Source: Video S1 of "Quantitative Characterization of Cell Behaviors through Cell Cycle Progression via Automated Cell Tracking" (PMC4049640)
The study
The authors build an automated live cell tracking program, with manual offline correction, and use it to measure cell shape, cell area and movement through the cell cycle in three human breast cell lines: MCF-10A (non-transformed), MCF-7 (non-invasive cancer) and MDA-MB-231 (highly metastatic cancer).

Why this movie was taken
It is the raw recording of MCF-10A cells, without tracking overlays, that goes with the tracked versions before and after offline editing. Cells are unlabelled and untreated, grown in six-well plates in a stage-top incubator. Imaging is negative phase contrast with a 10X lens: cells look brighter than the background, and brightness rises roughly with cell thickness. Single panel. Images were acquired every 2 min; the printed clock (h:min:s) runs from 00:00:00 to 39:52:00 over 300 frames, so the movie frames are about 8 min apart. No scale bar is visible in the first and last frames.

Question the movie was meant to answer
How do individual MCF-10A cells change in shape, position and number over about 40 h, and how do they behave around division?

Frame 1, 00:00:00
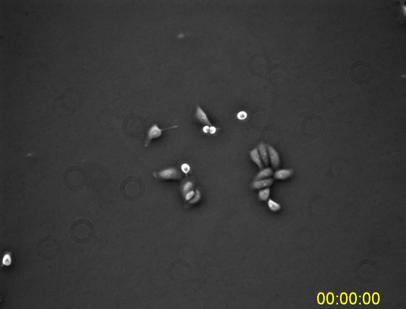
MCF-10A cells are immortalised but non-transformed breast epithelial cells. In culture they need growth factors such as EGF to proliferate, crawl by actin-driven protrusion and rear contraction, and join neighbours through E-cadherin junctions into islands. To divide, an adherent cell loosens its focal adhesions, and cortical actomyosin tension and osmotic pressure round it up, making room for the spindle; the daughters then respread. Because brightness here follows thickness, the unlabelled cells report this cycle themselves: flat interphase cells look dim, rounded ones brilliant. The recording asks how shape, movement and number change through that cycle.

The culture is now sparse, with about twenty cells and plenty of free substrate, so crowding should barely limit spreading or growth. Roughly eight or nine cells form one island, elongated and packed side by side, which suggests cohesion and perhaps shared ancestry. A smaller group sits nearby, while a lone cell extends a long thin process, either a protrusion or a tail left as it moved. Two very bright, touching spheres beside a spread cell are probably daughters finishing cytokinesis. The other isolated bright round cells could be in mitosis, poorly attached or dying; a single frame cannot distinguish these, but subsequent division or respreading would.

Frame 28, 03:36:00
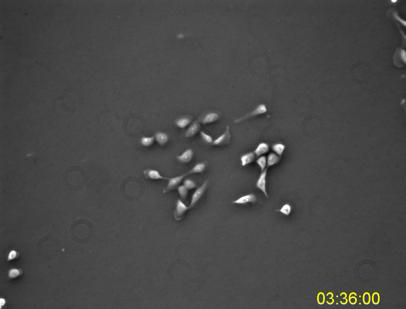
The cells outside the large island pass through a burst of mitoses while the island, without visible division, reorganises by migration. The ambiguous bright spheres near the groups are now resolved as mitotic: one splits into two cells that crawl apart on a thinning tether, and the other gives two small cells. The lone cell with the thin process rounds within about half an hour, then yields two spread cells. Further divisions follow, taking these groups from about ten cells to sixteen. Daughters flatten within roughly half an hour, presumably as cortical tension falls and integrin adhesions rebuild. So many divisions in under four hours suggest partly shared cycle timing.

The island's roughly eight cells open into a ring joined by narrow bridges by 02:56, then five regroup, one trails from them and two sit apart. Its cohesion is therefore looser than I implied: E-cadherin contacts probably yield and re-form as cells pull on them. These cells also look brighter, hence thicker and less spread.

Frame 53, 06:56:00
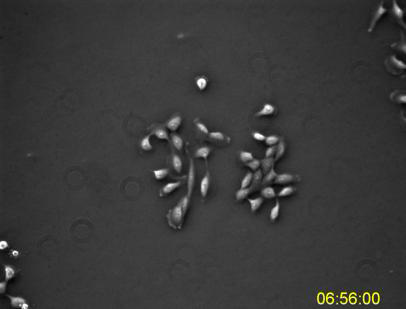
The island now has its own wave of mitoses, a few hours behind its neighbours. Each of its eight cells divides once, giving about sixteen: the first is round by 03:44 and splits at 04:00, three more split at 04:16, and the other four follow one by one between 04:56 and 05:36. Most stay round for only about 16 to 24 min before splitting. One division per cell within about an hour and a half suggests that related cells kept similar cycle timing, as lineage-tracked cancer and stem cells do, even between cousins (PMC7018508). The thick, bright look I described as poor spreading was probably partly late-cycle growth. The daughters flatten and lengthen within about half an hour, then interlock into a branching sheet, probably restoring integrin and E-cadherin contacts.

The other group stays near sixteen cells without clear division, and its cells migrate instead. A string of elongated cells trails behind one with a broad ruffled lamellipodium, where actin probably drives the front. The long-tailed cell returns to the group, then leaves again. Another pulls away on a thin tether and is round by 06:56; so soon after this group's divisions, recoil after release is likelier than mitosis, and a split would settle it.

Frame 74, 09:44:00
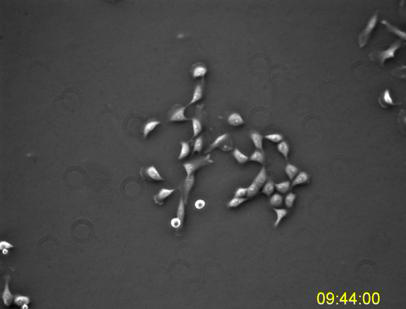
Migration dominates this interval, with cohesion repeatedly broken and restored while cell number barely changes. The round cell that had left the group stays single and becomes a crescent with a thin fringe, so it had recoiled rather than entered mitosis. An elongated pair pulls apart by 08:48: one cell extends toward that lone cell and reaches it, while the other spreads a lamellipodium toward the island and touches or nearly touches its edge, bringing the two groups together.

The island, still about sixteen cells, compacts and then opens into an arc joined by narrow contacts; a cell that detached from its lower edge rejoins. Junctions are probably yielding to traction and re-forming on contact.

Two spread cells, including the one with the broad ruffled front, become brilliant spheres between 09:20 and 09:44. Rounding this fast, and nearly together, suggests mitosis, possibly of cells that missed the earlier wave. Neither has split, so detachment or death remains possible.

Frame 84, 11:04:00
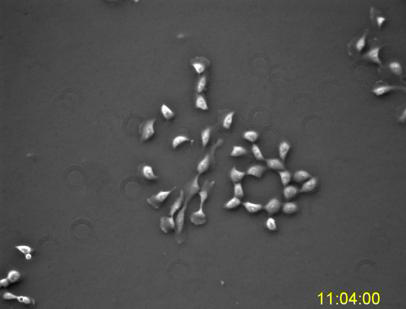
Both rounded cells were in mitosis, which settles the doubt about detachment or death: each is a pair of spheres by 10:00, and the daughters are flattening by 10:24 to 10:40. In one pair, a daughter spreads a ruffled lamellipodium while its sister is still round, so adhesion recovers unevenly; by 11:04 a narrow neck joins that broad-fronted cell to an elongated neighbour, probably its sister. These divisions add two cells to the smaller group.

The island reshapes without clear division. Its members pull apart, contact new neighbours and close into a ring around bare substrate by 11:04, probably because junctions redistribute traction along the chain. The cell that reached from the smaller group loses its link there and joins the island, raising it to about seventeen: groups exchange members.

The smaller group's column also breaks. A stretched cell shortens toward two upper neighbours between 10:48 and 11:04, as expected if its trailing adhesion released and actomyosin contracted.

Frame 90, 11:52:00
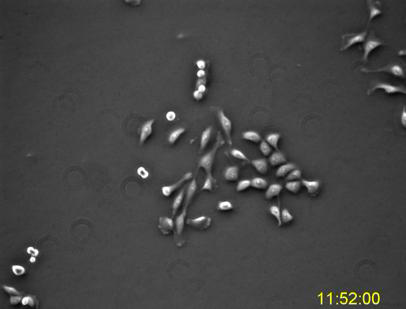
A second wave of mitoses begins in the smaller group while the island reshapes without clear division. In the upper three-cell column, the top and bottom cells are round by 11:28 and paired spheres by 11:44; the middle cell stays flat, making five. A lone cell at this group's outer edge rounds by 11:36 and pinches at 11:52, presumably as its actomyosin ring constricts. Another is round by 11:44, unsplit. With rounding to splitting taking only 16 min or so, these cells seem to pass quickly into anaphase. Their near-synchrony suggests inherited cycle timing, but whether they are daughters of the first wave needs lineage tracking.

In the island, the ring's lower arc moves inward and closes the bare space, as expected if contractile cells shorten a linked chain. One lower cell elongates, detaches and shortens; two others hang by a thin link. The broad-fronted cell's neck snaps around 11:36, so the probable sisters separate.

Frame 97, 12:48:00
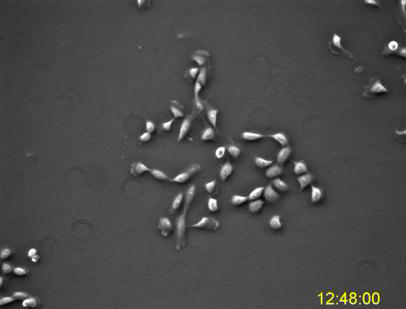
The smaller group's second mitotic wave continues, and its daughters rebuild contacts soon after division. The unsplit round cell is two cells by 12:00, and the pinched outer cell's daughters separate by 12:08. A nearby spindle-shaped cell, still flat at 12:00, is round by 12:08 and paired by 12:32. The upper column's daughters flatten and the lower end reaches the elongated cells below by about 12:32, while an outer daughter joins an elongated neighbour. Integrin adhesion and cell–cell contacts evidently recover within about half an hour, probably before the daughters have grown much.

The island shows no clear division but fragments: its left cells drift toward the smaller group, three right-hand cells lose a thin link after 12:32, and of the hanging pair one rejoins while the other is left alone. Traction is probably exceeding junction strength locally. A stretched bridging cell seems to round abruptly between 12:40 and 12:48 as its links part; recoil or mitosis could explain this, and a split would decide.

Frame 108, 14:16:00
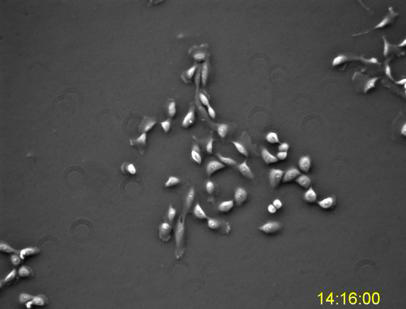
The island now enters its second round of mitosis, roughly nine to ten hours after its first and a few hours behind the smaller group, so the offset between the groups seems to persist. Two island cells, still flat at 13:44, are brilliant spheres by 14:00 and pairs by 14:16. The lower one was joined to the chain by a thin strand at 13:44 and is isolated once round; the upper keeps a thin link, so neighbours can stay tethered through rounding.

The abruptly rounded bridging cell was in mitosis: it pinches by 13:04 and is two small cells by 13:20. A spindle-shaped cell in the upper column rounds by 13:36, divides by 14:00 and has elongated daughters by 14:16.

The bridging cell's daughters slot in beside a neighbour with a broad thin lamella, and from about 13:36 the upper column, these cells and the island form one chain. It breaks by 14:00, leaving some island cells with the smaller group. The stretched left-hand string also parts by 14:16, its ends compact, probably through contractile recoil; the brighter end could instead be mitotic.

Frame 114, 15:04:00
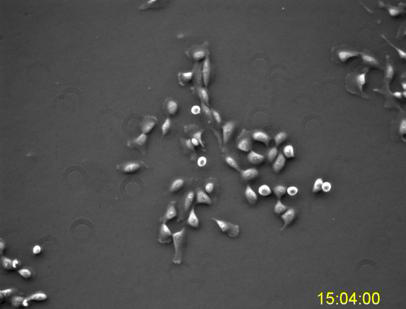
The second mitotic wave gathers pace. Five cells in and between the central groups are brilliant spheres at 15:04, three of them at the island's lower and right edges. Most were flat or elongated 16 min earlier, so rounding is fast; none has split yet. One cell between the groups gives the full sequence: it rounds by 14:24, stays single through 14:40, pairs at 14:48 and has partly flattened daughters by 15:04.

Both earlier island pairs flatten by about 14:40. The lower daughters knit back into the chain by 14:48 and stay linked by a neck, sitting beside two newly rounded cells, so fresh daughters probably help hold the island together while neighbours loosen adhesion. Links still fail: a chain-end cell detaches by 14:40 and rounds by 15:04, and the right-hand bridge parts as the cell on its inner side rounds.

The bright end of the broken left string respreads as one cell, so it had recoiled rather than entered mitosis.

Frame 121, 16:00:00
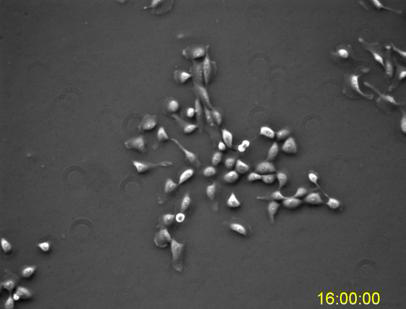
The five rounded cells were all in mitosis. They are still single at 15:12, four are paired spheres at 15:20 and the fifth has split by 15:28, so cells in both groups divide within about 8 to 16 min of one another. That tightens the case for shared cycle timing, although kinship remains unproven.

The island's new daughters flatten by 15:44 and slot into the lower arm, while the detached chain-end cells reconnect to it, supporting the idea that fresh daughters restore contacts. One outer cell pulls away on a thin tether, perhaps a persistent intercellular bridge or a stretched adhesion. The ring opens again as its left members shift toward the smaller group and meet the daughters of the mitosis between the groups. Recovery is uneven: a small bright cell remains at the uppermost division site 40 min later.

The wave continues: an island cell brightens by 15:44, is spherical at 15:52 and paired at 16:00. A lower cell of the smaller group is newly round, but unsplit.

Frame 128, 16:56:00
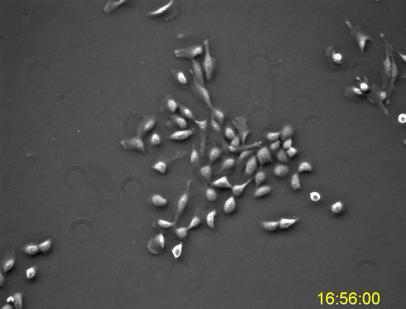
The second mitotic wave runs on while the two central groups mingle into one loose network. The lower round cell splits by 16:16, and its daughters have spread by 16:32. A cell where the two groups meet is spherical by 16:08 and paired at 16:24. At the island's upper right, one cell is spherical by 16:16 and paired by 16:32. Its triangular neighbour, still flat at 16:16, is round by 16:32 and paired by 16:48. A separate group near the field's edge also divides, giving pairs at 16:32 and 16:40. The lagging small bright cell at the uppermost division site also flattens, so it was slow to respread.

Brief rounding need not mean division: a left-hand cell compacts at 16:16 but is spindle-shaped again by 16:48, apparently single, perhaps after a contractile pulse.

The lower-right arm breaks up. Two of its cells meet as a pair below the island, while another, still linked at 16:48, is a lone sphere at 16:56. Mitosis probably weakened its adhesions, but recoil remains possible, as for the long lowest cell, which shortens and brightens.

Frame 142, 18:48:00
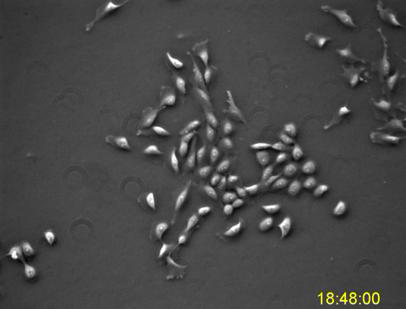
The second mitotic wave sweeps through the mixed network and then subsides. The lone sphere was in mitosis and is paired by 17:12. So was the shortening lowest cell, which is round by then and split at 17:20; one of its daughters has a broad ruffled lamellipodium at 18:48. Single cells in the island, the upper column, the left-hand cluster and the network's lower middle also round and divide between 17:12 and 18:08. Near the centre, two cells still angular at 17:52 have split or are pinching by 18:08. No brilliant sphere remains in the central network at 18:48, so most of its cells have probably returned to interphase.

Division and traction also change where the clusters connect. Elongated cells bridge their upper edges until about 18:32, then part, one shortening toward the right-hand cluster. Meanwhile the small central daughters pack together and, by 18:48, link the clusters along their lower edge. This supports fresh daughters restoring contacts, presumably through E-cadherin, as other links fail. A probable daughter of the lone sphere also rejoins the right-hand edge.

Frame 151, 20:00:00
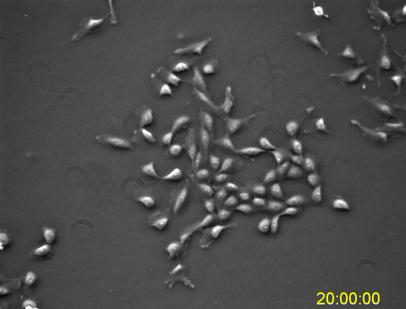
The central network spends this interval consolidating: only one clear division occurs there, supporting a return of most cells to interphase after the second wave. That late divider, a crescent-shaped cell below the right-hand cluster, thickens at 18:56, is a brilliant sphere at 19:12 and two cells by 19:28. Its daughters have lost most of their brightness by 19:44, and one elongates to the cluster's lower edge by 20:00, so spreading and contact again recover within about half an hour.

The clusters also regain their upper link. Cells on opposite sides extend toward each other and meet by about 19:28; this bridge lasts through 20:00. Below, the narrow link becomes a broader band as loose cells join, enclosing bare substrate. Protrusion probably finds neighbours, and E-cadherin contacts then hold.

Other contacts stretch: two left-hand cells are joined by a thin neck at 20:00, probably an adhesion rather than cytokinesis, since neither visibly rounded beforehand. Near the upper edge of the field, one previously elongated cell is newly bright and compact; mitosis is possible, but it has not split.

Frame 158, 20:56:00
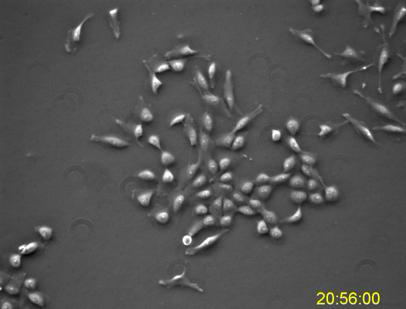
Traction again outpaces adhesion at the clusters' upper link, while no cell in the central network clearly divides. The bridge leaves the right-hand cluster by 20:16 as a bright, stretched pair, then splits: one cell shortens back into the left cluster by 20:32 and spreads, while the other compacts and drifts back toward the right cluster. Neither divides, so contractile recoil after junction release fits better than mitosis.

The left-hand thin neck also parts without cytokinesis, and one partner joins a short column of cells. The lone right-hand cell reaches its cluster by 20:16 and flattens against it. Central cells dim and broaden, two pressing along a straight border, probably as spreading and E-cadherin contacts mature.

The compact upper-edge cell was mitotic: it pairs by 20:16. At the lower chain, a cell still elongated at 20:40 is a small bright sphere by 20:48, attached to its neighbour. Mitosis or recoil remains possible, as it has not split.

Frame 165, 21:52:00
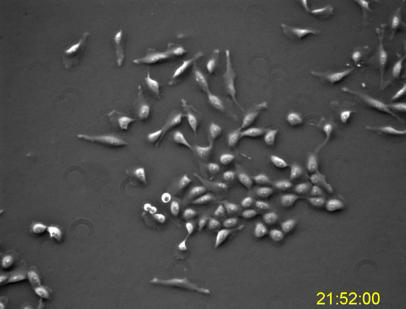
Mitosis resumes at the lower-left margin while traction rearranges the network. The small sphere on the lower chain was in mitosis, not recoil: it elongates by 21:04 and is two cells by 21:12. Its probable daughters flatten but remain joined by a thinning neck at 21:52, perhaps an intercellular bridge. A left-hand cell is spherical by 21:36, pinches at 21:44 and is paired at 21:52.

A short left-hand column snaps into three bright, compact cells by 21:04, as expected if contractile tension overcomes its junctions. Neither of the upper two divides: both reach the central network by about 21:36 and lengthen, so recoil was followed by migration and reattachment. The third probably becomes the new sphere at 21:52, still unsplit.

The clusters exchange a member too. The bright cell beside the right-hand cluster apparently leaves its neighbour and joins an extending left-hand cell by 21:44. Below, the centre packs more tightly, while one cell stretched between neighbours has concave edges, consistent with junctions under tension.

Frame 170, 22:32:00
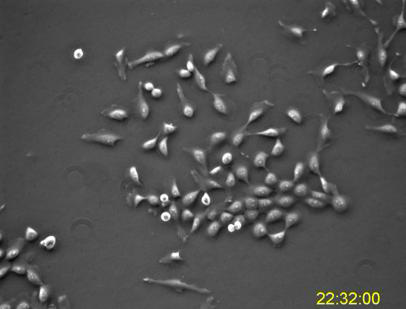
A third cluster of mitoses begins, roughly ten hours after the smaller group's second wave started, so a shared timing seems to persist, though lineages are untracked. The left-hand sphere was mitotic: it pairs by 22:08. Its lower neighbour rounds by 22:16 but has not split. In the upper group, a cell rounded by 22:00 and another by 22:08 both pair by 22:24; the first pair is already losing its round shape at 22:32, while the second stays spherical. A spindle-shaped cell at the network's lower edge thickens by 22:08 and pairs at 22:32. A far-left upper cell, still elongated at 22:24, is a sphere eight minutes later; like a bright teardrop-shaped cell in the network, it could be entering mitosis.

Meanwhile the earlier lower daughters lose their neck, one spreading a broad lamella as it leaves, so traction probably broke the link. Above the packed centre, a stretched cell releases its thin thread to the network and shortens toward two left-hand neighbours, consistent with contractile recoil.

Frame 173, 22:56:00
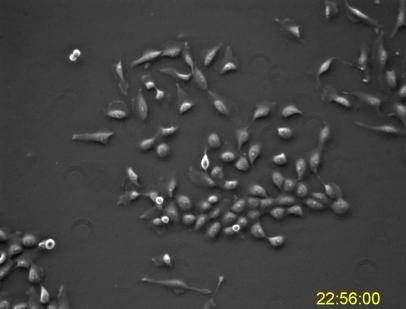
The third mitotic cluster moves from rounding into division and respreading. The far-left upper sphere is single at 22:40 and paired by 22:48; the lower-left sphere pairs by 22:40. The teardrop-shaped cell was entering mitosis too: it is elongated at 22:40, split by 22:48, and its daughters are dimming at 22:56.

Sisters recover unequally. In the lower-left and lower-edge pairs, one daughter flattens by about 22:48 while the other stays a small bright sphere. A left-hand daughter is still round about 48 min after division. Adhesion probably rebuilds at different rates, although poor attachment could explain the laggards. A triangular central cell becomes a bright spindle on thin processes by 22:56, which could be mitotic rounding or contraction.

Above the centre, one elongated cell loses its link and shortens by 22:40, as expected from contractile recoil, then parts from its lower neighbour by 22:56. Another extends a thin process to a right-hand cell by 22:48, but the contact is lost eight minutes later. A bright central cell simply flattens without splitting.

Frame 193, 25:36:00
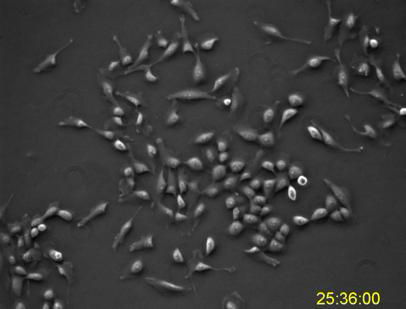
The third mitotic wave spreads into the central cluster, whose second wave was about ten hours earlier, so shared cycle timing still seems likely. The spindle-shaped central cell was mitotic, not contracting: it is two small spheres by 23:20. The lagging left-hand and lower-edge spheres have also dimmed by then, so slow respreading explains them better than poor attachment.

The left side divides first. One cell is spherical at 23:52 and paired by 24:08. At the upper left, a spread cell rounds by 24:16 and is paired by 24:32; its neighbour rounds as those daughters flatten and is paired by 25:04. Below them, a wedge-shaped cell rounds by 24:08 and then divides unequally in recovery: one daughter spreads thinly while the other stays a small sphere until about 25:20. By 25:12, at least four bright pairs appear in the central network, two stacked end to end, and most of these daughters are flattening at 25:36. The pair just above is unequal too, a small sphere beside a thin, spread cell.

Daughters stay packed in the right-hand cluster, probably held by E-cadherin, whereas left-hand cells lengthen into looser strings. The right-end group now joins only a short chain, which has parted from the cluster. Two bright cells nearby remain unsplit.

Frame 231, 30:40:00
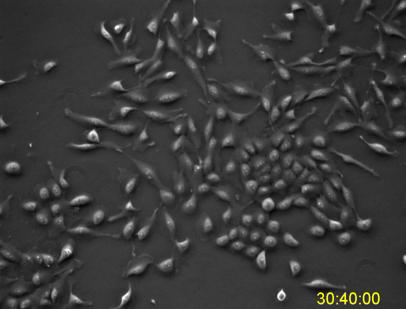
The third mitotic wave sweeps the right-hand cluster and the upper-right group, then subsides as migration merges formerly separate groups. The two unsplit bright cells were mitotic and are paired by 25:52. About nine more divisions follow in and around the cluster by 27:28, two of them among its packed cells at 27:12. The upper-right group has at least four brilliant spheres or pairs at 27:20 and mostly flat, elongated cells by 28:56. Bright cells are most numerous across the field at about 28:16 to 28:24 and few by 29:00 to 29:30, so most cells have by then probably returned to interphase.

Two modes of organisation now coexist. The right-hand cluster closes into a cobblestone sheet of dim, tightly apposed cells, probably through maturing E-cadherin junctions. Around it, spindle-shaped cells stream through formerly bare substrate and link the upper-right group to the sheet. Cell number clearly rises, through division and probably immigration. A cell inside the sheet rounds at 29:52 and has split by 30:08, so close packing prevents neither mitotic entry nor division. Another round cell sits at the sheet's lower margin at 30:40, unsplit. Left of centre, part of the lower-left group loosens into separate, oval cells.

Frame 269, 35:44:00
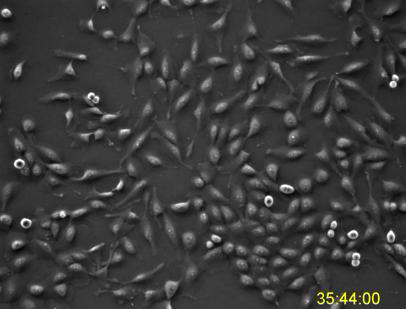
The sheet first adds a late burst of mitoses, then the field quietens before a fourth wave builds. The round cell at the sheet's lower margin was in mitosis: it is brilliant at 30:48 and paired at 30:56. Two more cells at the lower and right margins split by 31:20, and three cells farther in by 32:00. These could be late members of the third wave or early ones of the fourth; without traced lineages they show mainly that synchrony is loosening. Brilliant cells are very few by 32:40 to 33:12, more numerous from about 34:00, and at 35:44 include about five pairs and six unsplit spheres or ovals across the field. The sheet contributes pairs at its right and left edges and bright cells in its upper part. Most sheet cells stay flat, yet crowding has not stopped proliferation, as ample growth factor would permit.

Between 30:40 and 32:24 the sheet fuses with the separate lower cluster, closing the bare gap. Its dense core moves downward while its upper part loosens and bare patches open, probably because migration and spreading redistribute cells faster than junctions confine them. To the left, elongated cells populate formerly open substrate.

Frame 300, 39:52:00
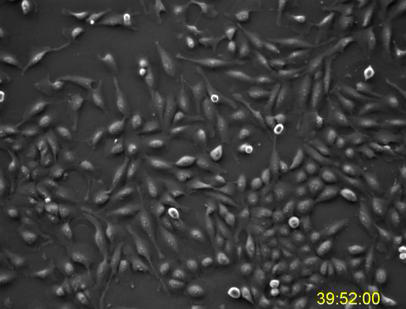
The fourth mitotic wave broadens into near-continuous division, so the culture ends still proliferating while early synchrony blurs, as expected from small cycle differences accumulating over generations. Rounded or paired cells are fewest around 37:04, about a dozen at 37:52, and still present across the field at 39:52. The sheet divides too, with several pairs at 37:52 and a newly round cell in its core at the end. Its core cells look smaller and slightly tighter by 38:32 to 39:12, probably because daughters inherit a limited area.

Contacts remain dynamic: a bare patch opens along the sheet's right side, while upper-right spindle cells align into streams, probably guided by neighbours. Sister recovery can be very unequal. A cell above the sheet rounds at 37:52 and splits at 38:00; one daughter dims and flattens within about 16 min, while the other is still a small sphere in nearly the same place at 39:52, almost two hours later. Earlier laggards respread within about an hour, so poor attachment or early death of this daughter is possible.

From about twenty cells, the field now holds roughly 240, consistent with doublings every eleven hours or so, some of that through immigration.

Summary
MCF-10A cells alternate between flat, migrating interphase and brief rounded mitosis. They crawl, presumably by actin protrusion and actomyosin contraction, and form contacts that probably depend on E-cadherin. From about twenty sparse cells, the smaller group divided before 03:36. The island followed at about 04:00–05:36, each of its eight cells dividing once. Second waves began near 11:28 and 14:00, with divisions in the now mixing network subsiding by 18:48. Divisions resumed at about 21:00–22:30 on the left and above, reached the right-hand cluster from about 24:40 and, with the upper-right group, ran to about 29:00. A late burst in the sheet at 30:56–32:00 preceded a lull near 33:00. A fourth wave built from about 34:00 and blurred into near-continuous division. Typical cells rounded within 8–16 min, split some 16–24 min after rounding, and had daughters flattening within about half an hour. Between divisions, traction broke links, detached cells recoiled, and protrusions or daughters made new contacts. By 30:40 a cobblestone sheet coexisted with spindle-cell streams. At 39:52 roughly 240 cells were present and still dividing.

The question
The movie answers this partly. It clearly shows the division behaviour: flat cells round, split into two bright spheres, then flatten and often rejoin neighbours. The paired spheres at 11:52 and 22:32, with the frames around them, show this well, although some rounded cells at 16:56 needed later frames to separate mitosis from recoil. It also clearly shows growth to roughly 240 cells at 39:52, aided by probable immigration. Position changes as cells leave, exchange groups and merge; shape varies among ovals, spindles and broad-fronted cells. This raw version does not itself give individual cycle lengths, areas or speeds, because it carries no lineage tracks, crowding hides identities and no scale is shown.

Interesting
First, neighbouring groups divided in waves roughly ten hours apart, the island a few hours behind. Kin may inherit cycle timing, since in lineage-tracked human cancer and mouse stem cells cycle durations correlate out to second cousins (PMC7018508), although a shared plating or feeding history could also align cells. I am fairly confident of the early waves, but not of their cause. Lineage tracking with a FUCCI reporter, comparing sisters with unrelated neighbours, would test this.

Second, sisters often respread unequally: by 22:56 one daughter was flat while the other stayed round, and a daughter born at 38:00 was still round almost two hours later. They may inherit adhesions or cortical tension unevenly, though the longest laggard could be unhealthy. I am confident of the difference, not the mechanism. Imaging paxillin and myosin through division, with measured respreading times, would test it.

Third, a tightly packed sheet and aligned spindle streams coexisted late, and both divided. Local density may select morphology without yet stopping the cycle, though stable differences between lineages are possible. I am moderately sure. Replating each type at matched density, with E-cadherin, vimentin and EdU staining, would separate these.

